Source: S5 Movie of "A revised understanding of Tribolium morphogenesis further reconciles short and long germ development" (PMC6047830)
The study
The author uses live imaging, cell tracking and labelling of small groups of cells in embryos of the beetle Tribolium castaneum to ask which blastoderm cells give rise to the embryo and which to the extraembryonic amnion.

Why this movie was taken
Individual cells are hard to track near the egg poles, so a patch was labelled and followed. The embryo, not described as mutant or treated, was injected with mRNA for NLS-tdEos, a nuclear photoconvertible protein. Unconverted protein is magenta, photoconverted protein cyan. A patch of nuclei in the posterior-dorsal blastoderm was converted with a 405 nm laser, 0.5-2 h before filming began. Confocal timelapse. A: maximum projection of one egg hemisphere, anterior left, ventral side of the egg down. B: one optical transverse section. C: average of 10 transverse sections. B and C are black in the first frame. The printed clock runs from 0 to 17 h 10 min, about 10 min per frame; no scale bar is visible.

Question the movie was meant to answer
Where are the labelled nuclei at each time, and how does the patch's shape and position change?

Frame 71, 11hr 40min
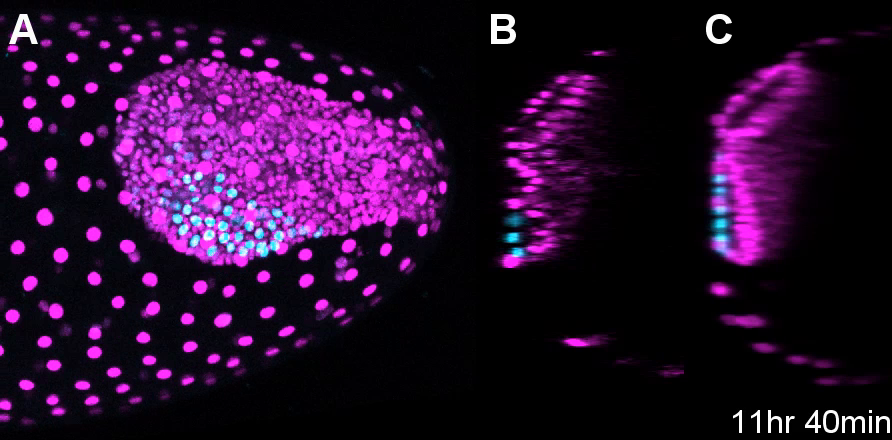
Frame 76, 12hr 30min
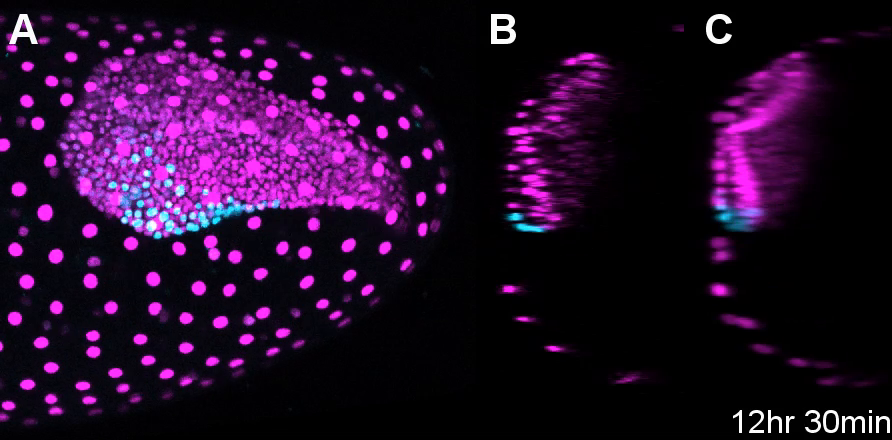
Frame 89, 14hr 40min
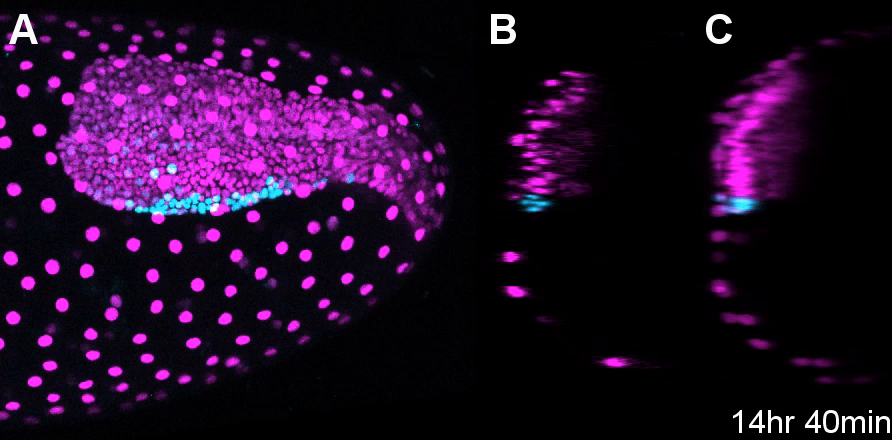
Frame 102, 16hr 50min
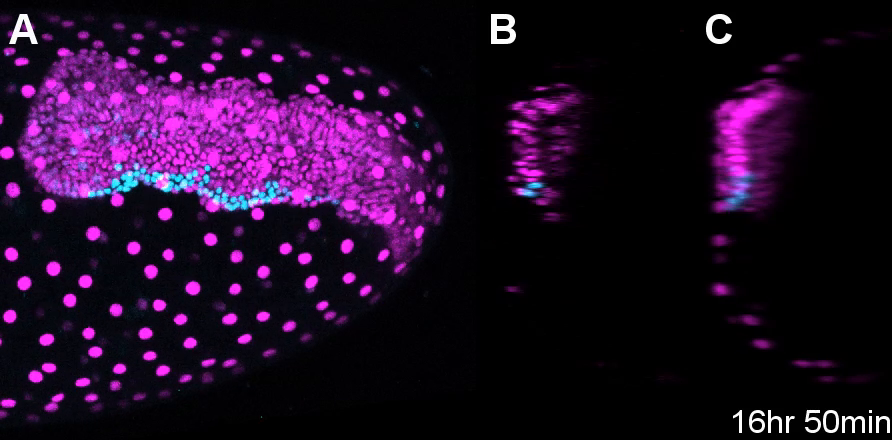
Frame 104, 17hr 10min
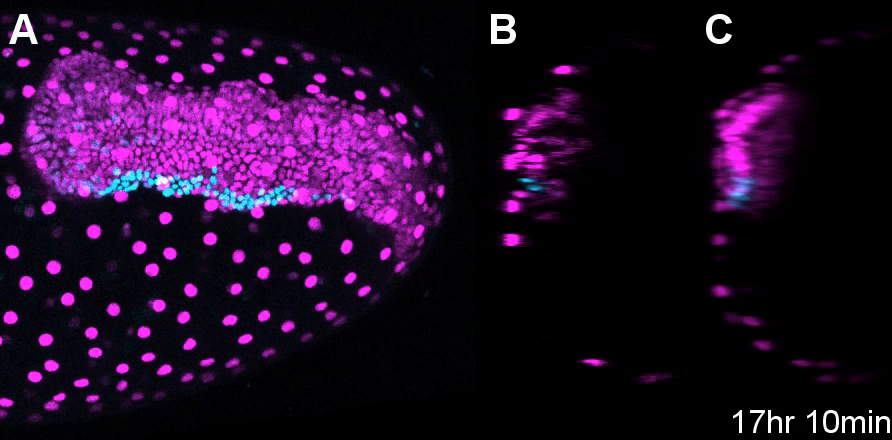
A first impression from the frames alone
Cells in the outer, amnion-like layer roll around the germband edge and become part of the thick embryonic epithelium. In the sections at 11h10, converted nuclei form a single row in the thin layer under the serosa, where amnion would be expected. From about 11h50 they occupy the rim. By 16h50-17h10 they lie within the margin of the thick inner epithelium, and no converted row is evident outside it. In surface view, an open patch becomes a dense edge row over the same period. Inference: much of the tissue that looks like amnion at this stage is prospective lateral embryo, so layer position does not predict fate, and the amnion/embryo boundary may lie further dorsally in the blastoderm than position in the outer layer implies. Individual cells are not tracked here.

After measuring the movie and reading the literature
Supposed membrane cells roll into the beetle embryo
In one beetle embryo, labelled cells that start in the thin outer layer once taken for a disposable membrane gather at the embryo's edge and many end in the thick embryo layer, which is the main result the source paper already reports.

What could not be tested comes first. S5 offers a projection and chosen sections, so single labelled nuclei cannot be followed in 3D, the whole-patch fraction that changes layer cannot be counted, and final fate is not marked. All S5 numbers come from one patch in one embryo.

Within those limits the observation is real. When the germband comes into view at about 11 h, converted nuclei form a row in the thin layer beneath the serosa. Relative to the ridge of the thick epithelium, the centre of the label lies about 15 px outside at frame 68, with 1% of signal inside. In all six frames measured from 98 to 104 it lies inside, with 59-88% of signal beyond the ridge. Four choices of ridge window agree at both ends. Meanwhile cyan peaks away from the edge fall from 34 of 47 to 14 of 59.

Several measurements limit this. Label remains away from the edge, so the patch does not all move. The ridge itself comes nearer the surface, which supplies about half of the relative shift. The final margin is only 0.4 px in one window. Label in the averaged section falls from 101k to 29k while the surface total falls only from 343k to 301k, and the planes were repositioned. Crossing came at about 14h40-15h10, and the rim stage was later than first reported.

Rotation within the serosa is known but does not carry label past the ridge. Sampling of different cells by a moving plane is not fully excluded by S5 alone. It becomes unlikely beside the author's tracks in a second embryo: of 189 marked nuclei in S2, 111 join the embryo, 20 end at the edge and 58 stay outside. These classes are the author's. S3 agrees but is the same embryo as S2. S7 seems to stay spread, by eye.

The interpretation is right, and it is the source paper's central claim. Figure 3A-F' shows this embryo; its legend says all converted nuclei start in the dorsal epithelium and most move into the ventral one. Figure 2 tracks cells, Figure 6 draws the small dorsalmost amnion domain, and S1-S3 Figs hold the graded conversions the reader asked for. The proposed causes, including the intercalation tracked in this embryo in Figure 4, are the author's and are untested here. A later beetle paper cites the fate map. Only numbers are added, so interest is low.

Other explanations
1. Different labelled cells sampled as the section plane moves (0.03 as sole cause). For: planes are repositioned and C loses label. Against: the surface patch gathers at the edge with total label nearly kept; but gathering at an edge in projection does not itself show which layer, so S5 alone does not fully close this. 2. Rigid rotation of the germband in the serosa (under 0.02). For: rotation is reported. Against: it does not carry label past the ridge of the thick layer. 3. Outer labelled cells lost, hidden inner labelled cells remain (under 0.02). Against: 0-1% of cyan inside the ridge at frames 68-70; but deep label could be hidden by scattering, and this was not testable. 4. Colour leak (under 0.01): leak G/R 0.18 was subtracted; a frame without a visible patch gave 2,146 units over panel A.

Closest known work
PMC6047830 (source, opened): same embryo, same sections, same conclusion; what is left is only my numbers. PMC4786423 (passages read): rotation of the embryo relative to the serosa; the passages read do not report this flow. PMC11274815 (passages read): cites the source for the presumptive amnion region. PMC9574642 (opened; the word search found no match). PMC3828757, PMC7645651, PMC13569860: search abstracts only.

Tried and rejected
First depth measure without colour unmixing mixed magenta into cyan; replaced. Panel B alone is noisy and plane-dependent. Blob counts of leftover label (10-15, no clear trend) merge touching nuclei; replaced by peak counts, which still undercount crowded nuclei at the edge. Single-nucleus tracking in S5 was not attempted.

